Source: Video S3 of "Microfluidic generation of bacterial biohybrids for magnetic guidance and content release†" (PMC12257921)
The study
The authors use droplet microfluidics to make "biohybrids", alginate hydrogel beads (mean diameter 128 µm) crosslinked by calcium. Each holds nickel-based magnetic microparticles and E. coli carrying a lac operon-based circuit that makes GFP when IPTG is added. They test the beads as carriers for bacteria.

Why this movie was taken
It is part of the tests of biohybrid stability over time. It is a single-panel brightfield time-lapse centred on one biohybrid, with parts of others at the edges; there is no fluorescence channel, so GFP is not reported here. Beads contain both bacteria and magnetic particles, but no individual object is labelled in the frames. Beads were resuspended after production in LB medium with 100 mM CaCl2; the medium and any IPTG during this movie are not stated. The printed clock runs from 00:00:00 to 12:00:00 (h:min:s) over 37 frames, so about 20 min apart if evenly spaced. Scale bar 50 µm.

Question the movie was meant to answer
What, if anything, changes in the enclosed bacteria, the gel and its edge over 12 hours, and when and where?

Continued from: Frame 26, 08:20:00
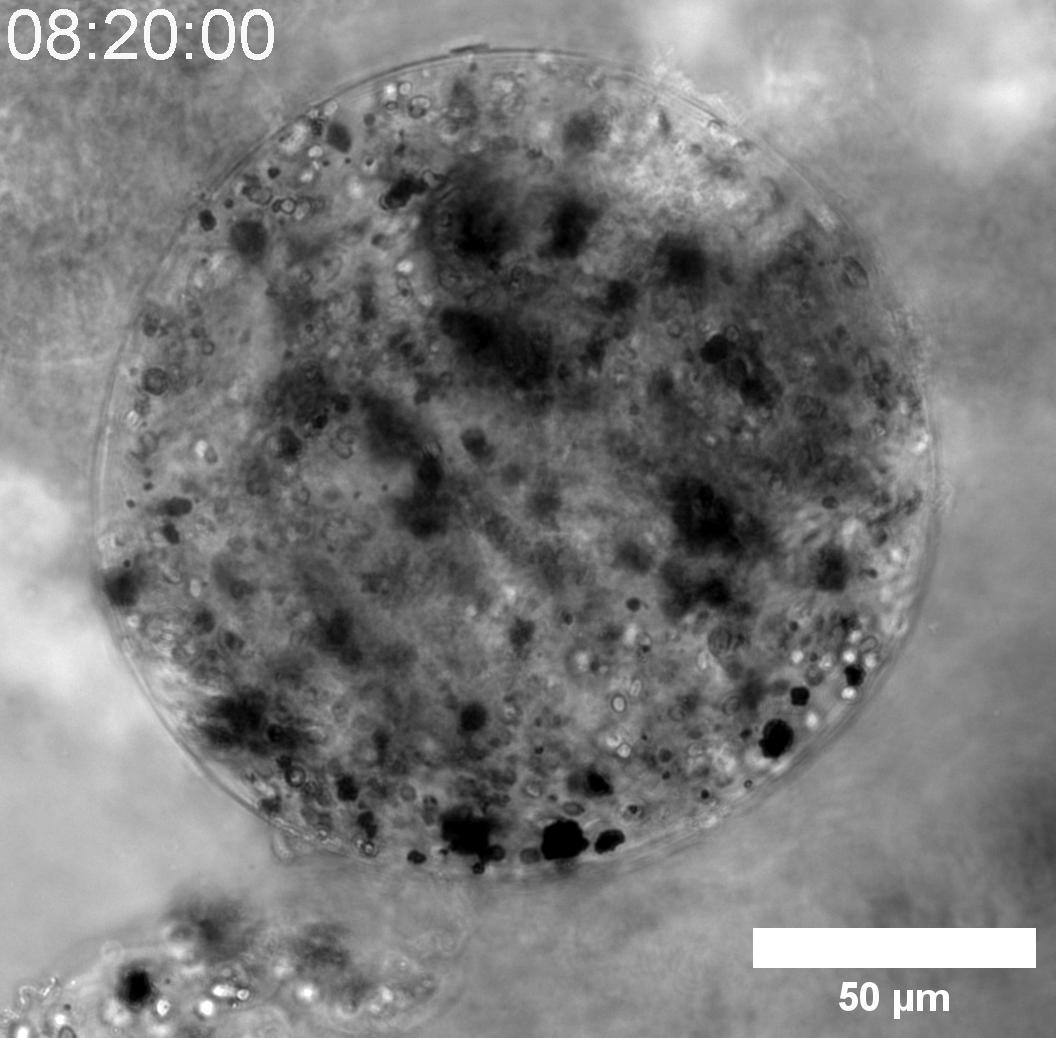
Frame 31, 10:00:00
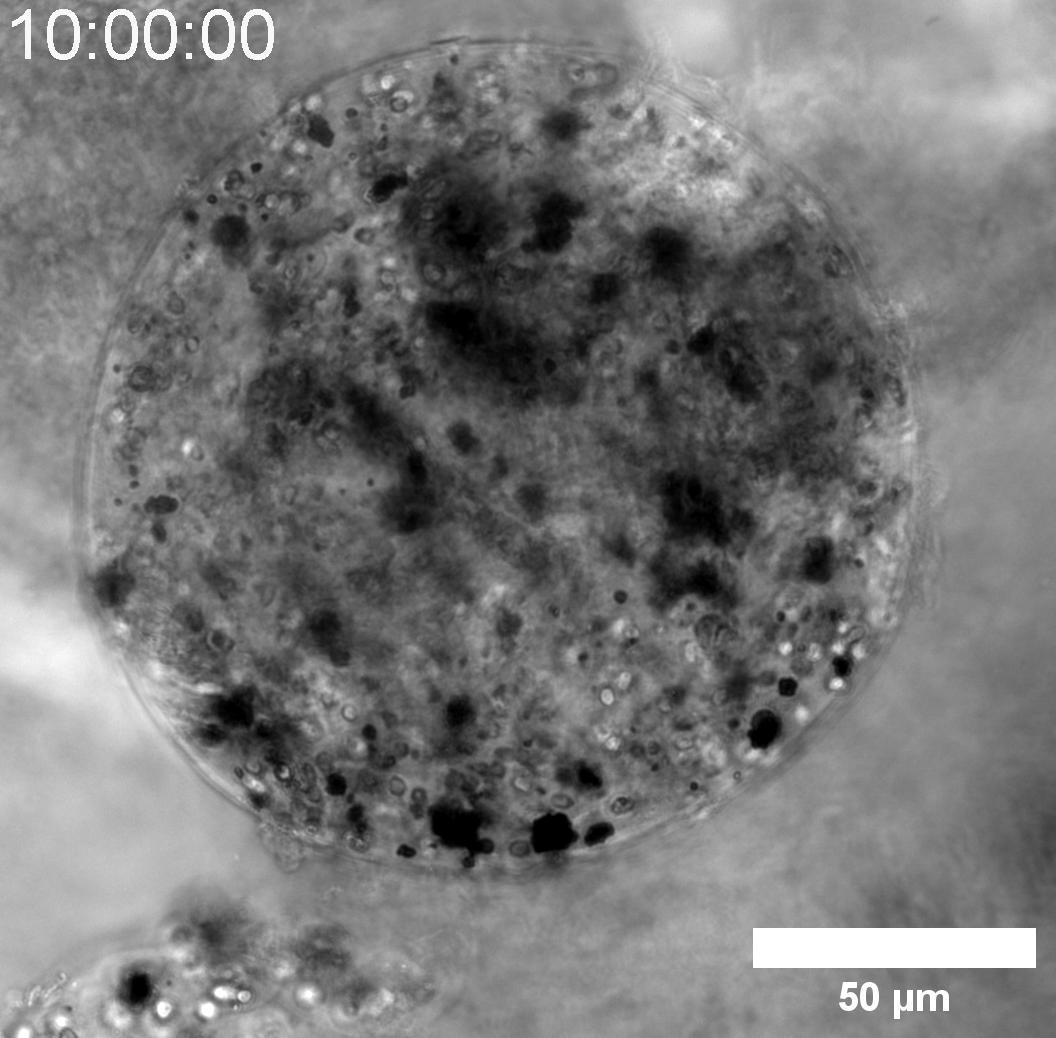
The edge of the gel gives way locally while the enclosed bacteria gain little. The lower-left blister grows from a clear cap into a granular lobe: its tip moves about 2 µm farther out, to roughly 7 µm beyond the rim, while the particles beside it keep their places. The lower right dome also enlarges, and fine fibrils fringe the upper-right rim around 09:00. The granular filling suggests a colony bulging outward under or through a weak patch of alginate. In softer synthetic gels, growing *E. coli* colonies do fracture the matrix at the surface (PMC12278213). Frayed gel coming into view as the bead rolls could look similar. No cells visibly leave.

Inside, growth is at most slow. The paired ringed bodies in the lower bead and the bright ones beside the lower-right particles keep their neighbours and much the same size. The bodies in the lower-left neighbour, which stays put and so is free of rolling, also barely change, so the slowdown is probably real; oxygen, nutrients or gel stiffness could limit it. Ringed bodies look clearer near the lower-left and top margins, and an elongated body about 8–9 µm long appears just inside the top rim, probably through rolling or refocusing.

The network as a whole holds, its outline widening by less than half a micrometre. The load drifts 2–3 µm with roughly half a degree of counterclockwise turning.

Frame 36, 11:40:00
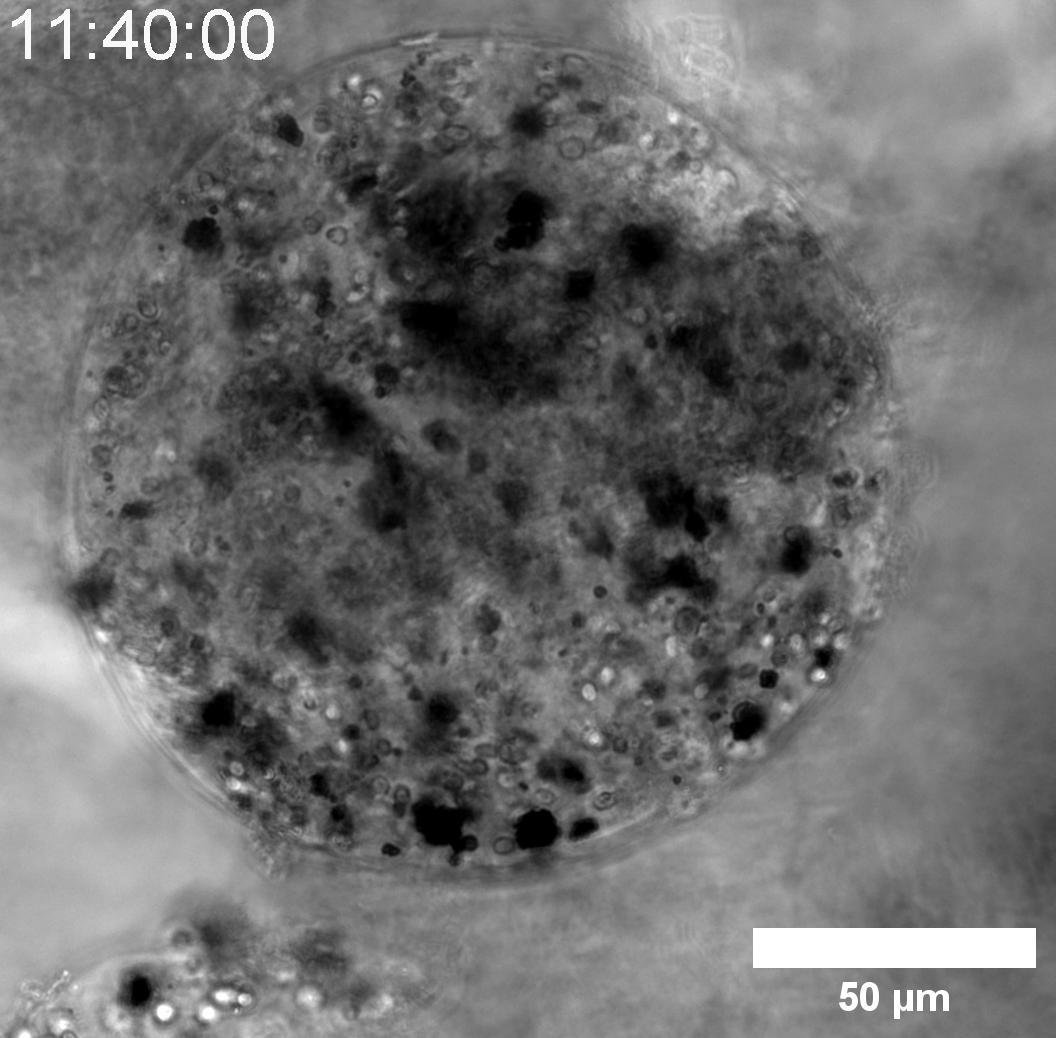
The main change is again at the gel surface, where outgrowths enlarge at several sites. The lower-left lobe extends about a micrometre farther and is now packed with granules and small rings. The lower right dome reaches about 6 µm beyond the rim. Streaks radiate about 10 µm outward from the upper part of the right edge from 10:20. At the upper right, the low fringe becomes a mound of looped, granular material some 15–20 µm across between 10:00 and 10:20 and then persists. Such a jump is too fast for division alone, so an attached mass has probably swung into focus, but the slower lobes fit colonies or weakened alginate pushing outward. No cells are seen detaching, so full escape is not shown.

Under the top and upper-right rim, more ringed bodies about 3–5 µm across become distinct, and the hazy granular patch partly resolves into rounded bodies. The elongated body under the top rim separates into a small body beside a ring about 6 µm wide. A nearby dark clump sharpens too, so rolling has probably exposed existing colonies. The paired bodies in the lower bead, those beside the lower-right particles and those in the still neighbour barely change, arguing against a late growth burst.

The load moves steadily 2.5–5 µm and turns about 1° counterclockwise, the upper part travelling farthest, while the gel still holds its particles in one arrangement.

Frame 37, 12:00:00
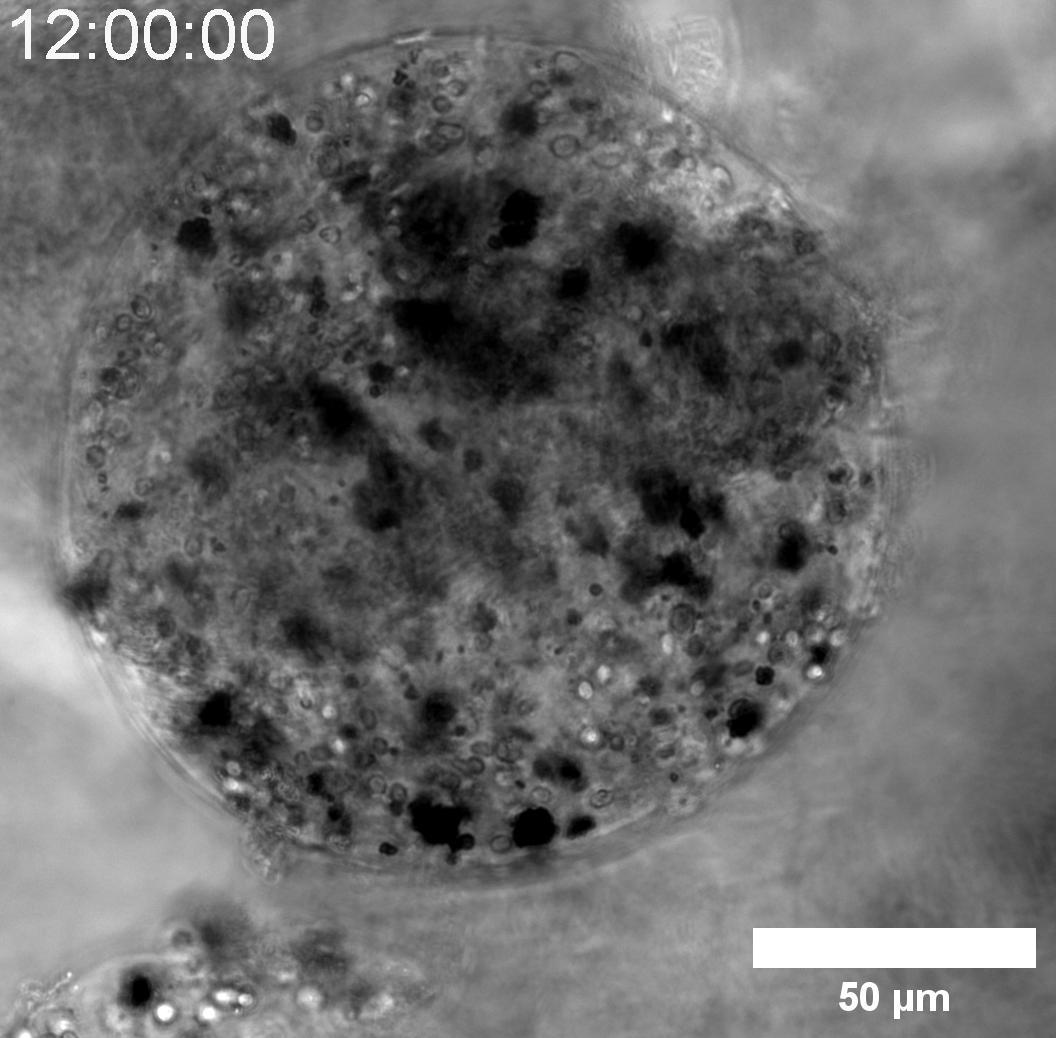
The gel ends the 12 hours still holding most of its bacteria, probably as confined microcolonies, but its edge is no longer smooth. The bead is about 148 µm across, some 2% wider than at the start and about 2.5% wider than at 05:00. Nearly all of the rim has crept outward relative to the particles since 05:20, most at the top. Slight swelling, through growth pressure or loosened calcium crosslinks, would explain this, though a blurred lower rim and the roll of a not quite round bead could give part of it. The network has held overall.

In this last interval the bead again moves as one body: its load shifts about 1 µm and turns roughly a third of a degree counterclockwise while the lower-left neighbour stays still. More oval, ringed bodies stand out under the top and upper-right rim, but rolling or refocusing explains such a rapid gain better than division. The paired lower bodies and those beside the lower-right particles keep their size and neighbours.

The lower-left lobe now stands roughly 8 µm beyond the rim and is filled with bright granules, the upper-right mound persists with concentric outlines, and streaks and a dome remain along the right edge. Bacteria growing out with or through the alginate are plausible there, yet no departing cell is seen. Brightfield supports retention and probable growth, but cannot establish viability.

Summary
The biohybrid works as a living gel: calcium-crosslinked alginate should let nutrients through but hold bacteria and particles in place, so daughter cells accumulate where their founder was trapped. At 00:00 the bead is about 145 µm across, with a smooth rim, dark clumps (probably nickel) and mostly faint specks between them. Bright bodies lodge beside lower-right particles by 03:00, and by 05:00 rounded bodies 2–4 µm across stay fixed beside their neighbours, probably microcolonies. The lower-left neighbour gains over the same hours. After about 07:00 the interior changes little in either bead, but the edge does. A blister distinct at the lower-left rim by 07:20 grows into a granular lobe about 8 µm proud by 12:00, a dome swells on the right edge, and threads outside the upper-right rim become a fibrous fringe around 09:00 and a mound by 10:20. The load shifts about 11 µm and turns roughly 4.5° counterclockwise overall, mostly after 05:20, yet its particles largely keep their arrangement. The outline ends only about 2% wider.

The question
The movie answers partly. Bacteria probably grow as confined microcolonies, with the clearest rise between 02:40 and 06:40; 00:00 against 05:00 shows it best. The neighbour strengthens this, because it brightens from 02:40 to 05:00 while nearly still. The paper's legend also reads the movie as anchored colonies growing. Growth is still an inference in brightfield, because rolling changes the view of the main bead, dark clumps hide the core, and a few ringed bodies near the left and lower-left rim already exist at 00:00. The gel holds as a body: no cell is seen leaving, and the outline goes from about 145 to 148 µm, within which slight swelling and rolling cannot be fully separated. Its edge does not stay intact in shape: lobes and fibres enlarge from about 07:00 at the lower-left, right and upper-right margins. Viability and GFP cannot be judged.

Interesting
Rounded bodies appear directly against dark particles at the lower-right rim by 03:00 and persist to 12:00. If these are colonies beside nickel, leached ions do not create a strong killing zone. Confidence is low to moderate; a constitutive fluorescent strain, nickel-free beads and a nickel assay would test it.

Growth levels off after about 07:00 in both beads, including the neighbour that no longer moves, so the slowdown is probably not just rolling. Oxygen or nutrient limits, or gel stiffness, could restrain colonies; in other hydrogels stiffness limits *E. coli* colony size, and deeper colonies tend to be smaller (PMC12152833). Confidence is moderate for the slowdown and low for a rim bias: the core is hidden, and in the authors' fluorescence movie of other beads GFP spots fill the whole disc with no clear excess at the rim. Confocal imaging of labelled cells, with varied oxygen, medium renewal and alginate concentration, would separate these.

The growing lobes may be the start of escape. In softer synthetic gels, *E. coli* colonies fracture the matrix, and those near the surface are thought likeliest to release cells (PMC12278213), which would fit granular bulges arising where small bodies crowd the rim. Weakened alginate or bacteria growing on the surface remain possible, and the sudden upper-right mound is probably partly a change of view. Confidence that the lower-left lobe truly enlarges is moderate to high; confidence in its cause is low. Labelled alginate with fluorescent cells, cell-free beads and colony counts of the surrounding medium would distinguish them.

